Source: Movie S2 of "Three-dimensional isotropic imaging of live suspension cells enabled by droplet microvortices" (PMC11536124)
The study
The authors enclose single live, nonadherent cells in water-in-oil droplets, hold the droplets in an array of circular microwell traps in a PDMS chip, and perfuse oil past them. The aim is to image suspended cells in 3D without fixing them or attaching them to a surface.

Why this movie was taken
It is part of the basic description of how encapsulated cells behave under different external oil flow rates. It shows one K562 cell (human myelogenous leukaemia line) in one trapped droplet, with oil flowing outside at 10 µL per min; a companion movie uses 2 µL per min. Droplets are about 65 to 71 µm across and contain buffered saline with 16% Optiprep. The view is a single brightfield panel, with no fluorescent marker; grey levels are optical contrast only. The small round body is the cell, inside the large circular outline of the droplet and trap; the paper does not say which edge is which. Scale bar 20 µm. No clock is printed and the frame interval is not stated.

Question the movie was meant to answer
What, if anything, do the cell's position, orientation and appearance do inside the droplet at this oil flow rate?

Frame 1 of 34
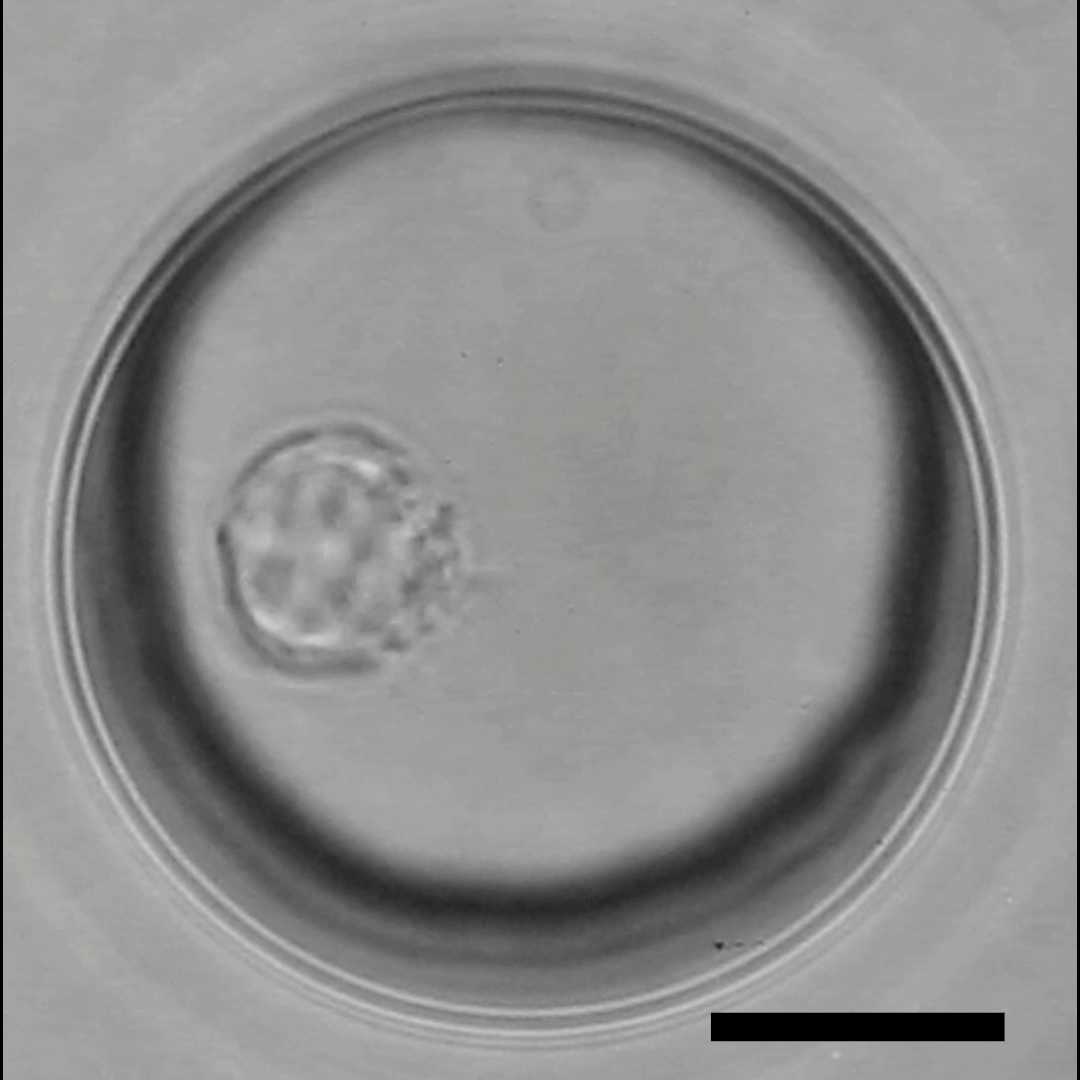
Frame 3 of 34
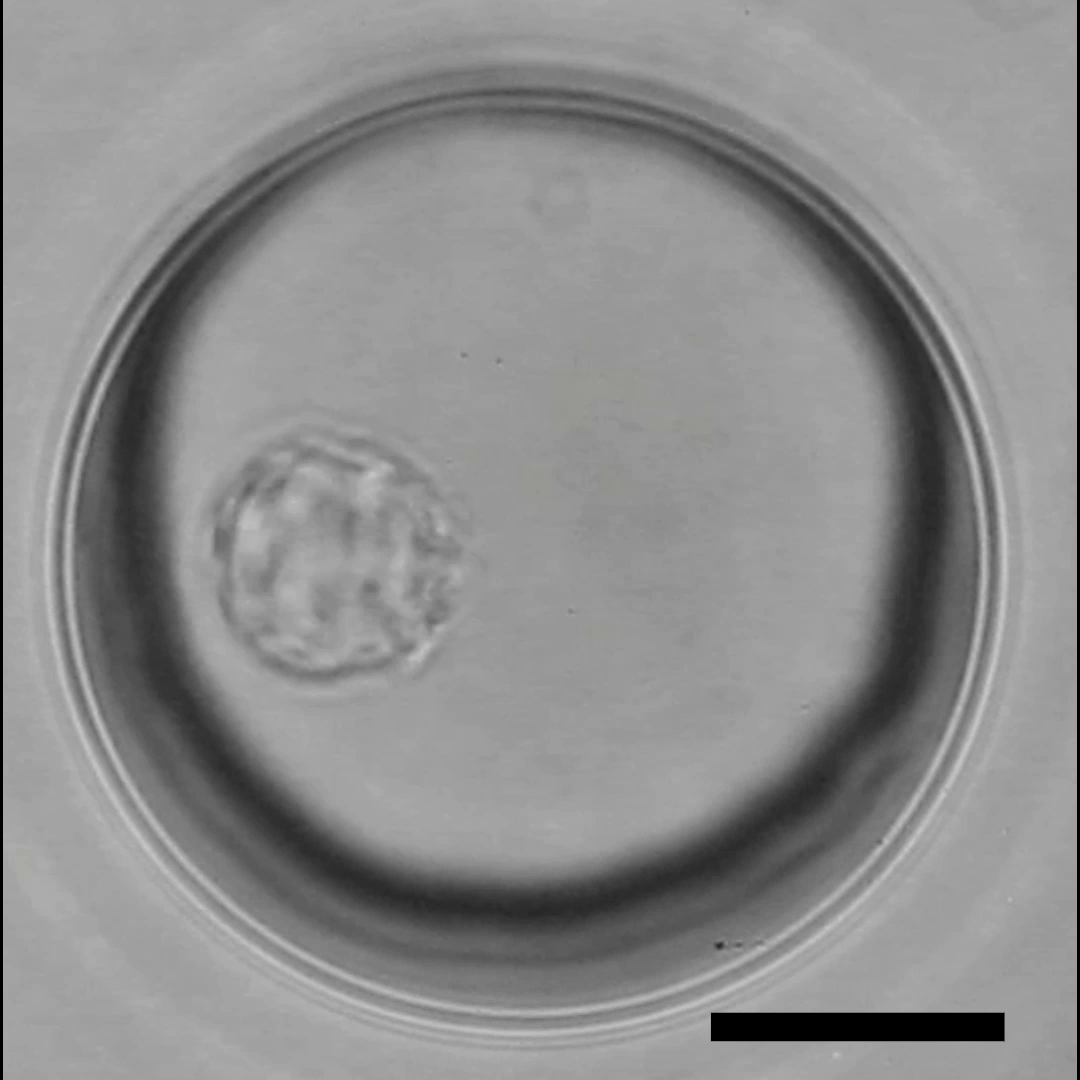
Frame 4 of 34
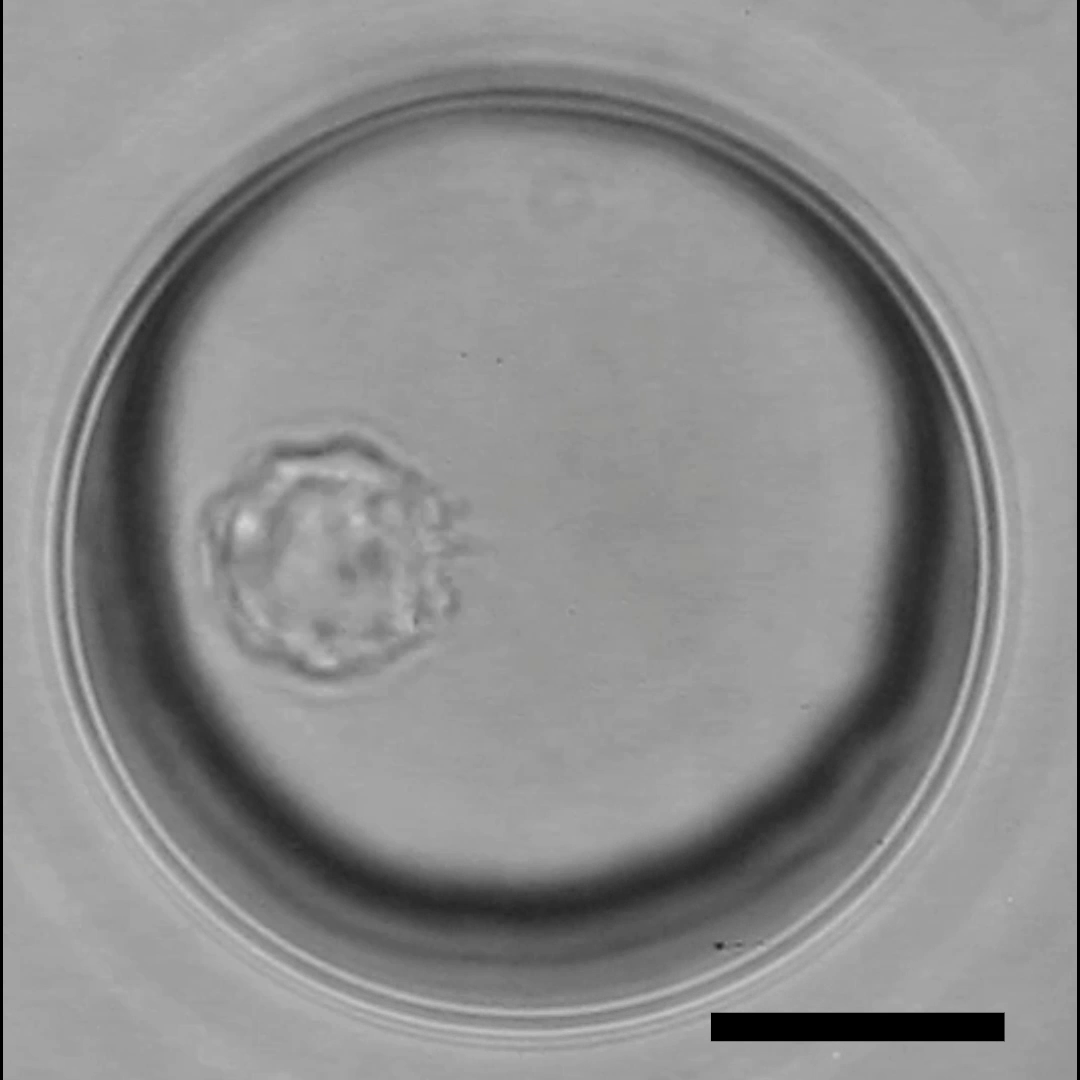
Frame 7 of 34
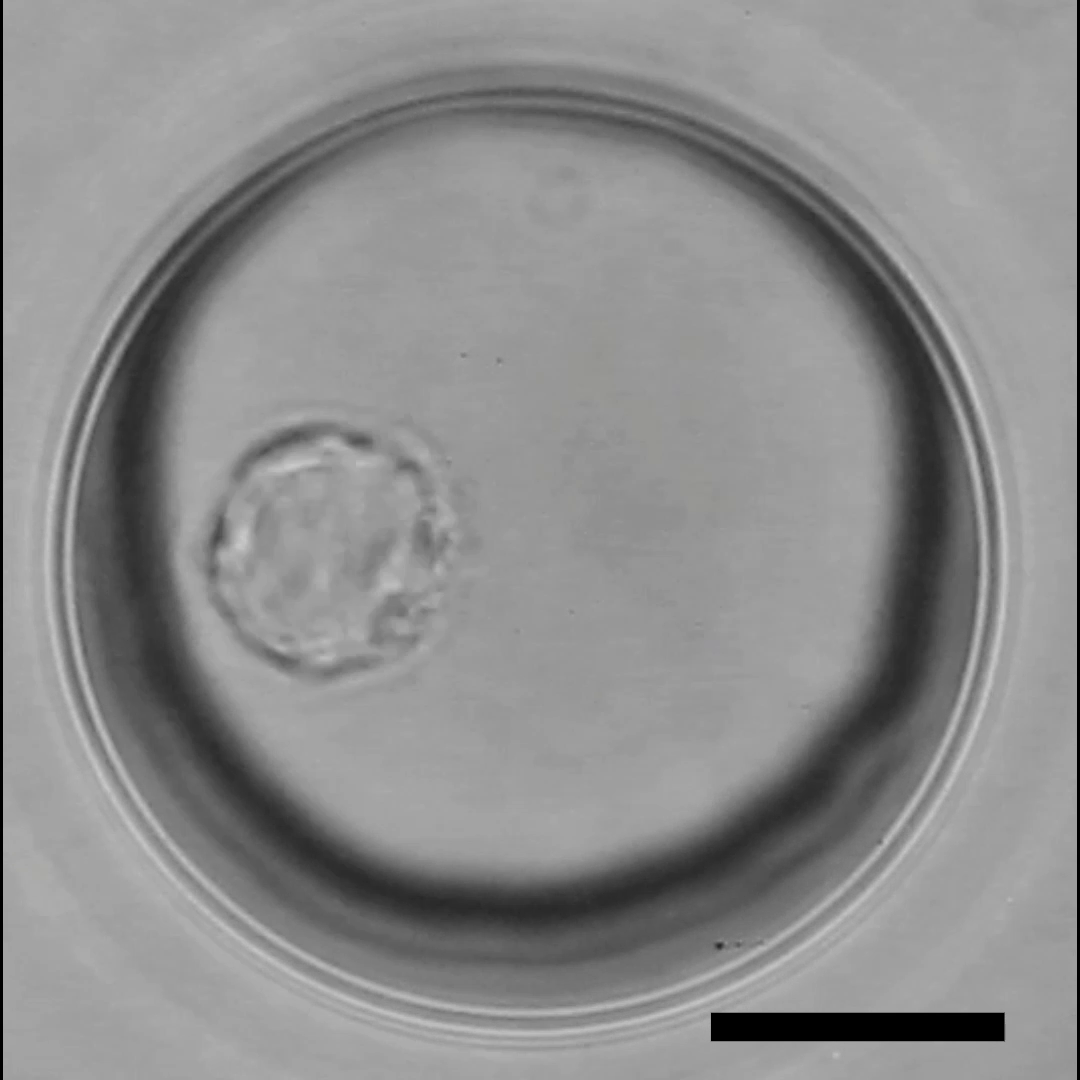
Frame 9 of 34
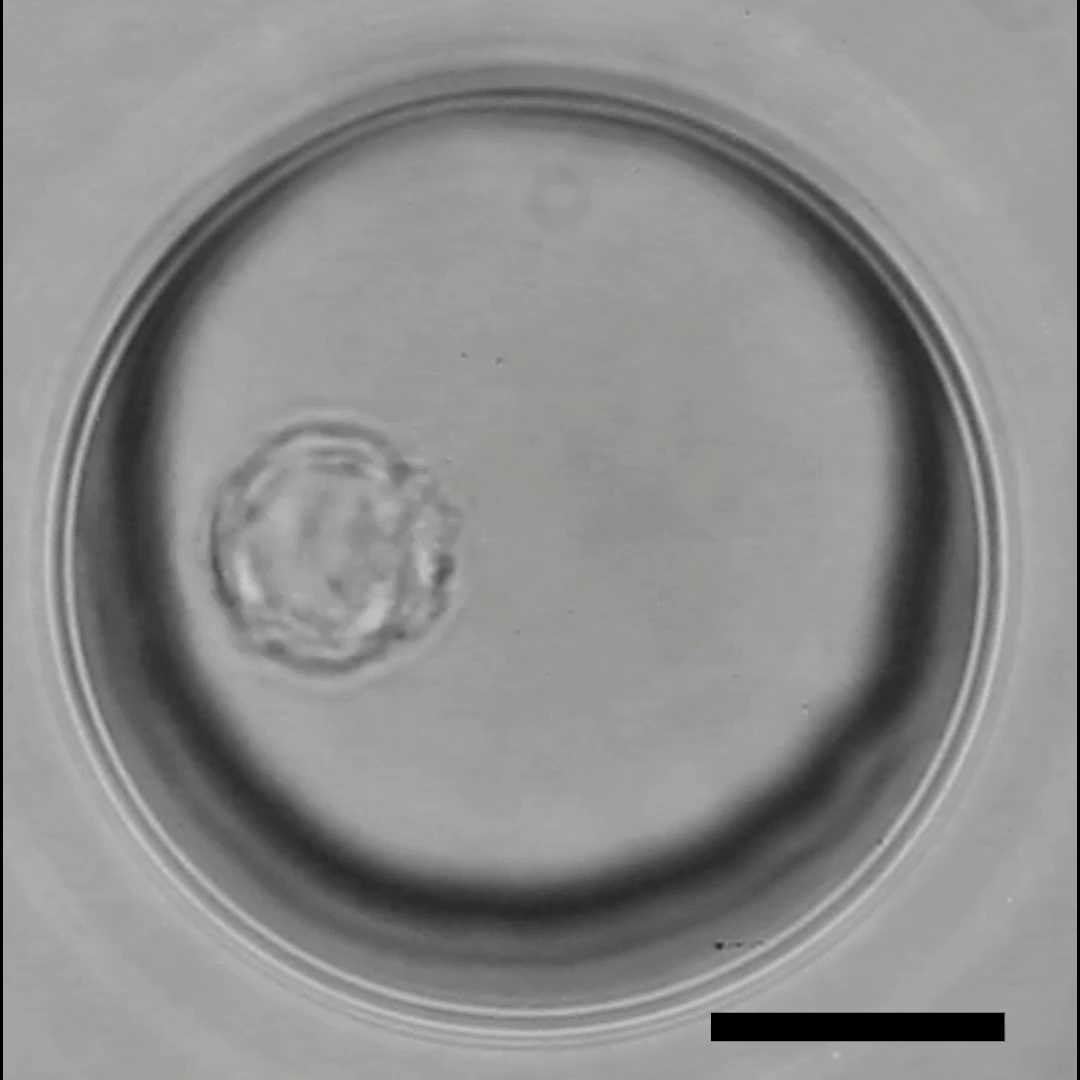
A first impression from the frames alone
The roll axis runs along a droplet radius and across the likely oil direction, which suggests a vertical recirculation cell. The cap-to-opposite-margin line, close to the roll axis, stays aligned with the line from the cell to the droplet centre. The dark crescent between droplet and trap is much wider on one side, as if the droplet were displaced across the trap roughly at right angles to that axis. Inference: if oil drag causes the displacement, oil flows across the roll axis, and saline moves in opposite directions above and below the cell. A symmetric flow passing both flanks of the droplet at mid-height should instead give a cell on the flank mainly an in-plane spin, which is not seen. The roll may thus report that drag acts mostly on the exposed top of the droplet. The crescent could also be optical, from tilt or trap shape.

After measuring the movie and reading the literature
Trapped cell rolls across the droplet's width
In both brightfield movies of the paper (2 of 2, one cell each, possibly the same cell), a cell at the side of a trapped droplet rolls about a roughly sideways axis, as the paper's own drawing shows for oil dragging on the droplet's exposed underside; the oil direction and the inner flow themselves cannot be seen.

First, what could not be tested. No movie marks the oil direction, none has tracer particles, and none has the flow off. The claims that the axis lies across the oil and that saline circulates in a vertical loop therefore rest on the paper's drawings, not on pixels. The counts are small: one cell here, and two other movies, one of which may show the same cell.

What is seen is a steady roll. The cell's texture returns every 12 frames, and within it patterns move up and down the image together, as near and far surfaces of a turning ball would. The axis is 5 to 8 degrees from image-horizontal, with an interval as wide as -8 to 16 when no direction is assumed; rotating the images rotates the answer, and shuffled frames give none. An earlier mirror test that seemed to agree was withdrawn, because in this movie it followed the static outline. A near-horizontal axis repeats in 2 of 2 other movies.

Alignment with a droplet radius depends on the edge. The axis is within about 6 degrees of the line to the outer ring's centre, but about 20 degrees off the line to the bright disc's centre, which the paper labels the droplet. The crescent is real and at about a right angle to the axis. In S1, at one fifth of the flow, it is on the same side and about half as large, but focus and crop also changed, so drag and optics are not separated.

Small in-plane spin is shown in one movie only. In S1 the axis leans 9 degrees out of the image plane and planted tilts were recovered; in S2 the control failed.

The best explanation is a one-sided vortex driven where oil touches the droplet. The exposed face is the bottom, since wells are inverted, so the reader's 'top' is wrong. The symmetric model the paper uses for its rate law fits S1's tilt poorly, though cell depth is unknown. Cell positions are mixed: by eye 9 of 10 in Fig. 1D lie near the horizontal diameter, but only 2 of 3 in Fig. 1F. Rolling against the droplet wall is not excluded.

The source paper already draws this arrangement: oil along y, vortex in yz, axis along x (Fig. 1B), and a horizontal roll axis (Fig. 1C). Figures 2 and 4 add nothing on the axis. The nearest other paper opened, PMC8304737, models a cell spinning in place in a moving droplet's vortex. What is left is a few numbers and an unexplained crescent. Interest is low.

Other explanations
1. Symmetric vortex ring (Hadamard-Rybczynski, the paper's scaling model): a cell on the flank should spin partly or wholly in the image plane, tilt at least about 33 degrees for a cell 13.5 um off axis in a 33 um droplet (inference; cell depth unknown). S1 gives about 9 degrees with a working control (1 of 1 testable); S2 and S3 untested. About 10%.
2. Cell rolling against the droplet wall or floor by contact rather than suspended in a vortex core: same axis possible, cell depth unknown; not excluded, about 10%.
3. Oil parallel to the roll axis: contradicts the schematic, but direction is not recorded in the movies; about 5%.
4. Crescent as optics (focus, tilt, trap shape): outer edge is 60-62 um in both movies, the trap's 60 um, and droplets are 65-71 um, so the band is at least partly refraction at the meniscus. One droplet at two flow rates with different focus cannot separate this from drag; about 45%. It leaves the roll untouched.
5. Frame aliasing: unlikely; surface displacements fit about 30 degrees per frame.

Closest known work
PMC11536124 (source, opened): same geometry drawn as the working principle. Left over: numbers for axis and tilt, and the flow-rate difference in the crescent.
PMC8304737 (opened in passages): nearest other paper; a cell in a moving water-in-oil droplet orbits and spins in an internal vortex, and in the model spins in place at the stagnation point. Differs: moving droplet, no roof well.
PMC8781333 (abstract; passage search returned no match): one-sided carrier flow sets the sense of a droplet's inner rotation; no cell.
PMC10968096 (abstract only): electroosmotic rotation of K562 cells.

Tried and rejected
Per-frame centroids scattered by tens of px. First combined script returned nothing. Mirror test of a check withdrawn after a check: it followed the static outline in S2. A check printed strongest-peak angles with a 90-degree bookkeeping error; redone with controls in a check. Strip-wise tilt in S2 failed its control. Time-blocked roll speed in S1 locked onto static texture. S2 at lag 2 gave no vertical peak pair, as expected if 60-degree steps decorrelate the texture, but it is a failed repeat. Five searches found no other paper on flow inside a droplet held in a roof well.

